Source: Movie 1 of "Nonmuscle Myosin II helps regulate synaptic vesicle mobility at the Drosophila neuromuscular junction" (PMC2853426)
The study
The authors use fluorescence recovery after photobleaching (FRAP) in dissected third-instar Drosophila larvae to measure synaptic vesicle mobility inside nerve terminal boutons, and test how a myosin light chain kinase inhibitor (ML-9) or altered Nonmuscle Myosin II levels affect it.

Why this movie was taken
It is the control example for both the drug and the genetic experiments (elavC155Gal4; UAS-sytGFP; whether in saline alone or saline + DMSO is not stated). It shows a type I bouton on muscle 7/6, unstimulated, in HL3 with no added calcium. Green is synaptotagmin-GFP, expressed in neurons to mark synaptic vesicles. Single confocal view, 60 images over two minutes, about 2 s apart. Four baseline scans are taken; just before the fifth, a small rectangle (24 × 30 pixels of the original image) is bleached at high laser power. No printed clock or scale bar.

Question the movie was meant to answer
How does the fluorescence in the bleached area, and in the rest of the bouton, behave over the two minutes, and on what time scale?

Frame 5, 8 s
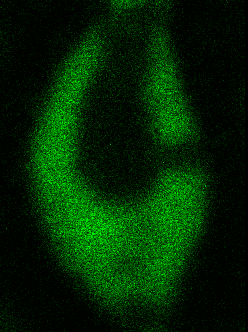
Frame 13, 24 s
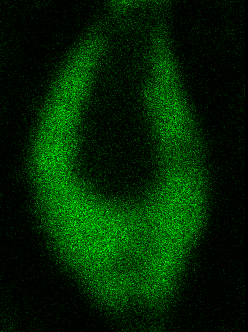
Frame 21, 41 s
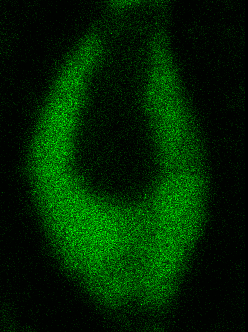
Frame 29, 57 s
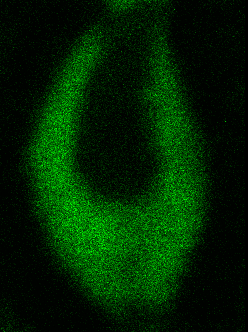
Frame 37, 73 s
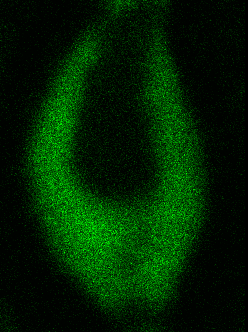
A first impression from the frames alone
The bleach deficit spreads along the arm and ends as an arm-wide dimming, not a local hole. Seen: the struck stretch rises from about 28% to 63% of baseline by 41 s, then stays level. Over the movie its flanks fall to about 64% (tip side) and 71% (broad-end side), while the opposite arm ends near 82-85%. By about 106 s the tip side matches the struck stretch. Inference: bleached vesicles mix into a small dead-end pool, so the plateau is largely dilution and would be misread as an immobile fraction in a standard single-region FRAP fit. The loss in the flanks also argues against GFP recovering in place. It cannot separate diffusion from many small motor-driven steps, and a tethered fraction may still contribute.

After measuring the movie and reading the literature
Bleached vesicles spread outward instead of staying put
In the one control fly nerve terminal filmed, the dark patch made by bleaching fades while its neighbours dim, as if bleached vesicles were slowly mixing along the arm, and this unfinished mixing could account for most of the incomplete recovery without many stuck vesicles.

Synaptic vesicles in a resting fly motor bouton are known to move. The question is what the incomplete refilling of a bleached patch means. The first reader proposed that bleached vesicles spread along the arm and that the plateau is dilution into a small dead-end pool.

Limits come first: there is one control bouton (1 of 1), one optical section, no direct vesicle marking, and no clear repeat among the other four movies. Cause is inferred.

The spread itself is seen. The struck stretch rises from 0.39 to 0.64 of baseline by 40 s while its flanks fall from about 0.82 to 0.62-0.64; the opposite arm ends at 0.80-0.82. The same distance bins centred on the unbleached arm end at 0.81-0.88, against 0.62-0.73 within 64 px of the bleach. The right-to-left ratio stays near 0.88-0.90, so the missing signal is moved, not refilled in place.

Two details fail. The far tip dims equally on both arms, so the dimming is not arm-wide. The level stretch after 41 s is a recovery of 4.5 +/- 0.6 % per minute hidden by scanning loss.

Diffusion in the bouton's own shape fits with 0-25% immobile. Synthetic movies carrying the real drift and noise returned the injected immobile fraction in 4 of 4 mobile cases and no spread for a frozen hole. A single-exponential fit reports 34% immobile for the data and 29% for a fully mobile simulation, so the warning is justified for that method. The stated mechanism is not: closed and endless arms agree at two minutes. The shortfall is better read as unfinished mixing.

Several measurements go the other way. The real misfit is over three times the synthetic one; the struck region recovers faster and ends lower than simulated, as a modest stuck fraction would give; the tip-side flank ends darker than modelled. I therefore hold this at about 70%.

In the ML-9 and overexpression movies the hole and flanks stay almost unchanged, arguing against in-place GFP recovery; RNAi recovers a little. The heterozygote looks spread, but its unbleached arm also dims, so I do not count it as a repeat.

The paper plots only the bleached region, acknowledges outward movement through double normalisation and claims no immobile fraction. That geometry can mimic stuck molecules in synapses is published from simulation (PMC12709255). What remains is a measured instance in one fly bouton: useful for reading such curves, modest as a finding.

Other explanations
1. Immobile fraction of 30% or more at the struck stretch: about 12%. For: data recover faster and end lower than the fully mobile simulation. Against: fits worsen and an injected 30% would have been detected.

2. GFP recovering in place as main cause: about 3%. For: small early gain in the right half (0.875 to 0.898). Against: the deficit is otherwise conserved and neighbours dim. The same label hardly recovers in ML-9 and overexpression boutons (0.17 to 0.26; 0.29 to 0.36).

3. Drift, tilt or defocus as main cause of flank loss: about 8%. For: both tips dim; the unbleached arm of movie 4 dims unevenly. Against: mirror bins (0.81-0.88) and the synthetic frozen hole with real drift (recovered D = 0) show no spread; arm widths and edge sharpness are stable.

4. Dilution into a small closed arm: about 4%. Against: infinite and closed arms agree within 2 min.

5. Exchange with out-of-slice vesicles: about 3% as main cause; cannot be tested in one section.

Many short motor-driven steps give the same maps as diffusion and are not separated; this is a mechanism within the favoured explanation.

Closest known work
Nearest: PMC12709255 (Dannenberg 2025, opened). Same: simulated bouton FRAP, where geometry and partial bleaching give two time scales and an apparent immobile fraction from purely diffusing molecules. Differs: simulation, other proteins, mammalian boutons; its plateau comes from bleach depletion and slow axonal inflow. Left as new: a measured map of flank dimming and a shape-aware fit in one fly motor bouton.

PMC5025287 (Rothman 2016, passages read): vesicle FRAP in mossy fibre terminals best explained by diffusion, with about 25% immobile; small spot, no flank map.

PMC4111356 (Myosin VI, passages read): same FRAP design in fly boutons, double normalised for movement of bleached molecules; bleach-region curves in the passages read.

PMC4446327 (passages read): whole-image normalisation corrects for bleach loss; infinite plane assumed.

PMC4479983 (abstract only): simulation of arbitrary bleach shapes.

Nunes 2006 and Gaffield & Betz 2007 were not found or opened.

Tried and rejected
- Unregistered ratio maps: false edge dimming from drift.
- Dead-end dilution: closed and infinite arms agree over 2 min.
- Whole-arm dimming: far tip not bleach-specific.
- Immobile fraction of 30% or more: worse fit, with detection shown by injection.
- Movie 4 as a clean repeat: weakened by its own unbleached arm; its fitted D (24-240) is barely constrained.
- Raw struck-region fit gives 0.54 apparent immobile, mostly uncorrected scanning loss.
- D in micrometres: not given; no scale.

